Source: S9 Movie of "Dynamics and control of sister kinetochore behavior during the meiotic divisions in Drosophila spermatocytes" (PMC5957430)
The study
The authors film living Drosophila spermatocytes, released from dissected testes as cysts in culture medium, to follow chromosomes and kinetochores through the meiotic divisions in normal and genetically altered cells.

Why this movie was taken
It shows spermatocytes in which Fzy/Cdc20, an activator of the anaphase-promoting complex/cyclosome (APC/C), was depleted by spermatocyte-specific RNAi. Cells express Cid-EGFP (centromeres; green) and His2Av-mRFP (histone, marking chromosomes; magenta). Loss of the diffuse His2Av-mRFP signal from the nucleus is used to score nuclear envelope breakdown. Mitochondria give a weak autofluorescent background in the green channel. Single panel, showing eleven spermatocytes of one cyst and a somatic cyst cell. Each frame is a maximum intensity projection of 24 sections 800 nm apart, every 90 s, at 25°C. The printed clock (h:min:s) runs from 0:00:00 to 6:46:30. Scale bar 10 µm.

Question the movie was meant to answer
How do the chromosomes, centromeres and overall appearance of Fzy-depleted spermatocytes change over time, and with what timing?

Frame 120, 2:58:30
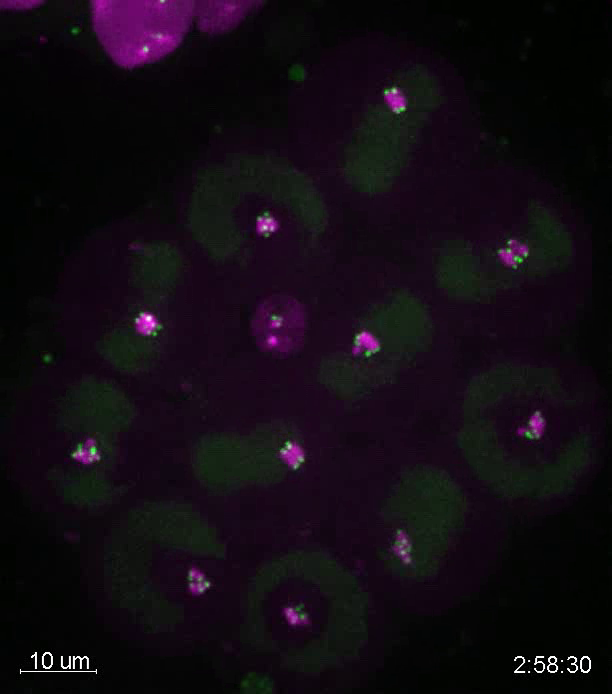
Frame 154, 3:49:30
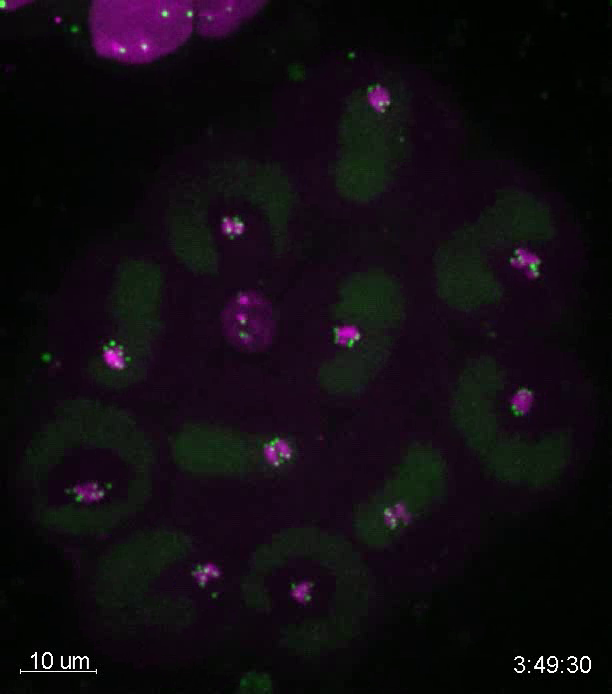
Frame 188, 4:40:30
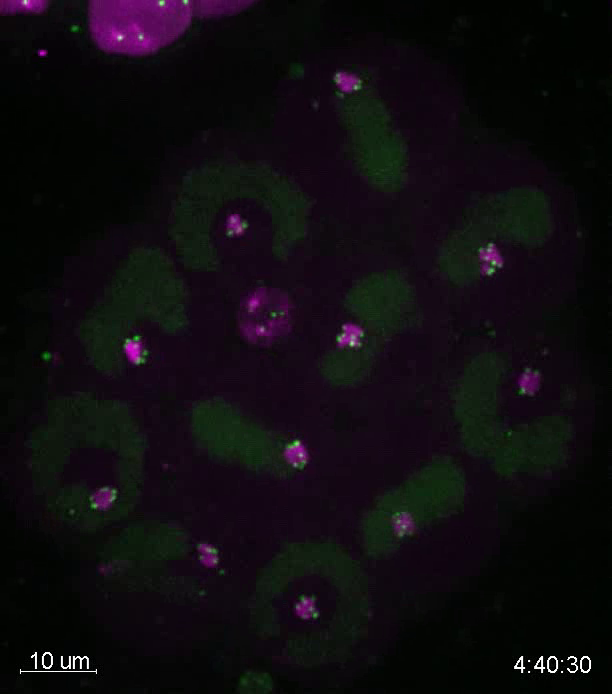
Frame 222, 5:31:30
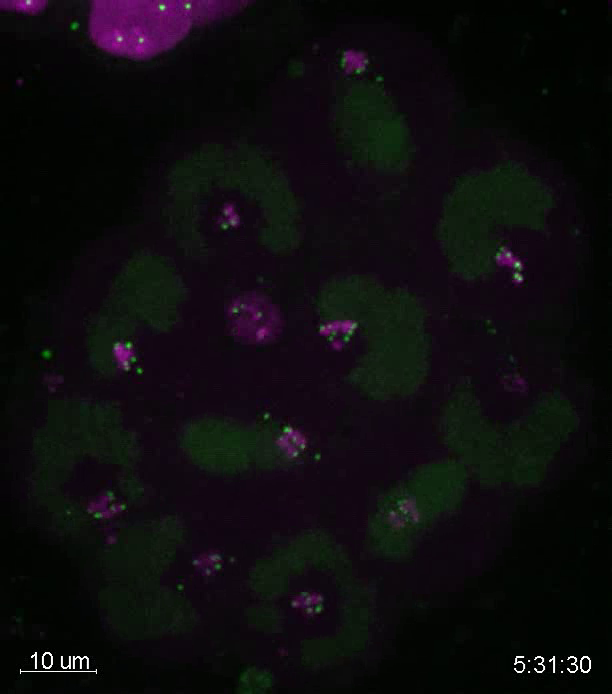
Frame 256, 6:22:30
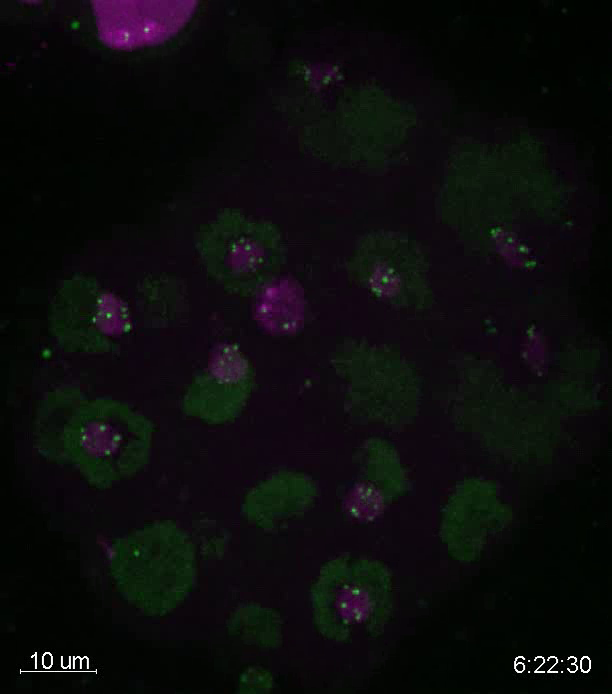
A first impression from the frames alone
Single centromeres leave the arrested set, often in opposite directions, while the large bivalents stay joined. Seen: single Cid-EGFP dots without obvious histone emerge from about frame 132. Some become opposed pairs, about 14 µm apart in the left-flank cell near frame 165 and persistently flanking the central-lower set from about frame 199. Known: fourth chromosomes are tiny and poorly shown by His2Av-mRFP, and separase cleavage normally releases the male homolog links. Inference: fourth-chromosome homologs may be pulled apart under prolonged spindle force without APC/C-Fzy, suggesting chromosome-specific link strength or slow link decay.

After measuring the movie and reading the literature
Tiny chromosomes may split early in stalled spermatocytes
In about 6 of 11 fly spermatocytes stalled for hours in the first meiotic division, two centromere spots with very little chromatin, probably the partners of the tiny fourth chromosome pair, moved to opposite sides of the chromosome mass while the larger pairs stayed together; why they do so is untested.

The decisive tests cannot be run on these movies: no fourth-chromosome label, no Fzy-depleted cells without microtubules, none lacking separase. What follows establishes a movement, not its cause.

Without Fzy, separase should stay off and homologs should stay joined. Yet in about 6 of 11 spermatocytes of this one cyst, two Cid dots leave the arrested set on opposite sides before exit. Three cases are measured. The left pair reaches 13.7 µm at frame 165, the topmost 12.7 µm at frame 154, and the central-lower pair stays 8-10 µm apart from about frame 200 to 227, with the mass between them. Three cases (lower-left, right-hand, central) rest on shorter or visual evidence. One cell does it only at exit, and four show no wide pair. The first departures come about 2.7 h after nuclear envelope breakdown. Earlier in the same arrest the detector finds almost no far dots.

The dots are probably the fourth-chromosome homologs, which carry minimal His2Av-mRFP. They have a weak red signal, two to three times what debris gives for its green contrast, although most debris readings come from one particle. Never more than 7 dots are resolved in the pair windows of three cells, which gives no sign of split sisters. Brightness is less helpful: central-lower dots match the inner ones, left and lower-left dots are dimmer.

Two results weaken the first reading. The pairs come back: left to 0.9 µm at frame 177 and 0.7 at 196, topmost to 4.3 at 159. An invisible tether or re-attaching univalents would both explain it. And in human cells stalled in metaphase, separase loss delays scattering, so residual separase is a serious rival here, where RNAi is used and cells eventually exit. In the central-lower cell one dot remains outside the reforming nucleus, so separation lasts at least there.

Controls are limited. S1 metaphase plates show no such pairs by eye, but the automatic detector failed there and that metaphase is short; colcemid cells were followed for only 50 min.

The paper's passages, Fig 7 and S2 Table on Fzy depletion deal with duration and mnm sister splitting, not with this. The nearest opened work is cohesion fatigue in human mitosis after Cdc20 depletion. What remains new is a probable chromosome-selective failure of crossover-free homolog links, in one cyst, with its cause open.

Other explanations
1. Residual or recovering APC/C-Fzy and separase activity cuts the weakest linkage. For: depletion is by one UASt-fzy RNAi line under bam-GAL4, its completeness is not measured in what I read, and cells exit abnormally after more than four hours; separase cleavage of UNO is the normal route (abstract). Against: no opening of large masses seen in the 1-2 h that follow. About 0.42. In human cells, separase RNAi delayed scattering during arrest (119 against 78 min), so a separase share is realistic.
2. Elastic histone-poor tether, not true release. For: left and topmost pairs return. Against: up to 13.7 µm; central-lower pair stays 8-10 µm apart for about 40 min with no histone bridge above off-axis level; one dot is left outside the reforming nucleus at frames 238-252. About 0.25, overlapping.
3. Split sister centromeres. For: satellites are dimmer in left and lower-left cells. Against: as bright as inner dots in central-lower; never more than 7 dots. About 0.13.
4. X and Y separating. Against: the histone-rich X arm is not carried out. About 0.05.
5. Centromere fragment, debris, noise. Against: paired emergence, continuous tracking, red ratio 2-3 times that of debris. Under 0.03.
6. Photodamage or culture decline: no control; cannot be excluded.

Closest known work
PMC3149067 (opened by keyword), nearest: extended metaphase, including Cdc20 depletion, causes scattering by uncoordinated loss of sister cohesion in human mitotic cells; reduced by suppressing microtubule dynamics. Same: metaphase stall through Cdc20 loss, only some chromosomes let go. Different: sister cohesin in mitosis, not achiasmate homolog links in meiosis I; no tiny-chromosome selectivity in the passages read. PMC7529252 (opened by keyword): UNO cleavage by separase releases homologs; uno mutants lose bivalents in prometaphase; chromosome 4 seen only by Cid. No selective chromosome-4 escape during arrest in the passages read. PMC4847790 and PMC9767379 (opened, keyword search without a match). PMC3492190 and PMC4507009: abstracts only. What is left as new: a chromosome-selective, late opposed separation in about 6 of 11 Fzy-depleted spermatocytes of one cyst.

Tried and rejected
Automatic satellite counts in the right-hand, upper-left, right-upper and left-upper cells: contaminated by debris and background, replaced by eye. Automatic detector on the S1 control: failed, 96 of 922 spots flagged for trivial reasons. Exact dot counting to eight: dots merge. Cid brightness as a sister-versus-homolog test: mixed. Colour crosstalk: debris gives a ratio of 0.19 against 0.41-0.63, but mostly from one particle. Extra satellites after about frame 224 in cells already decondensing were not counted.

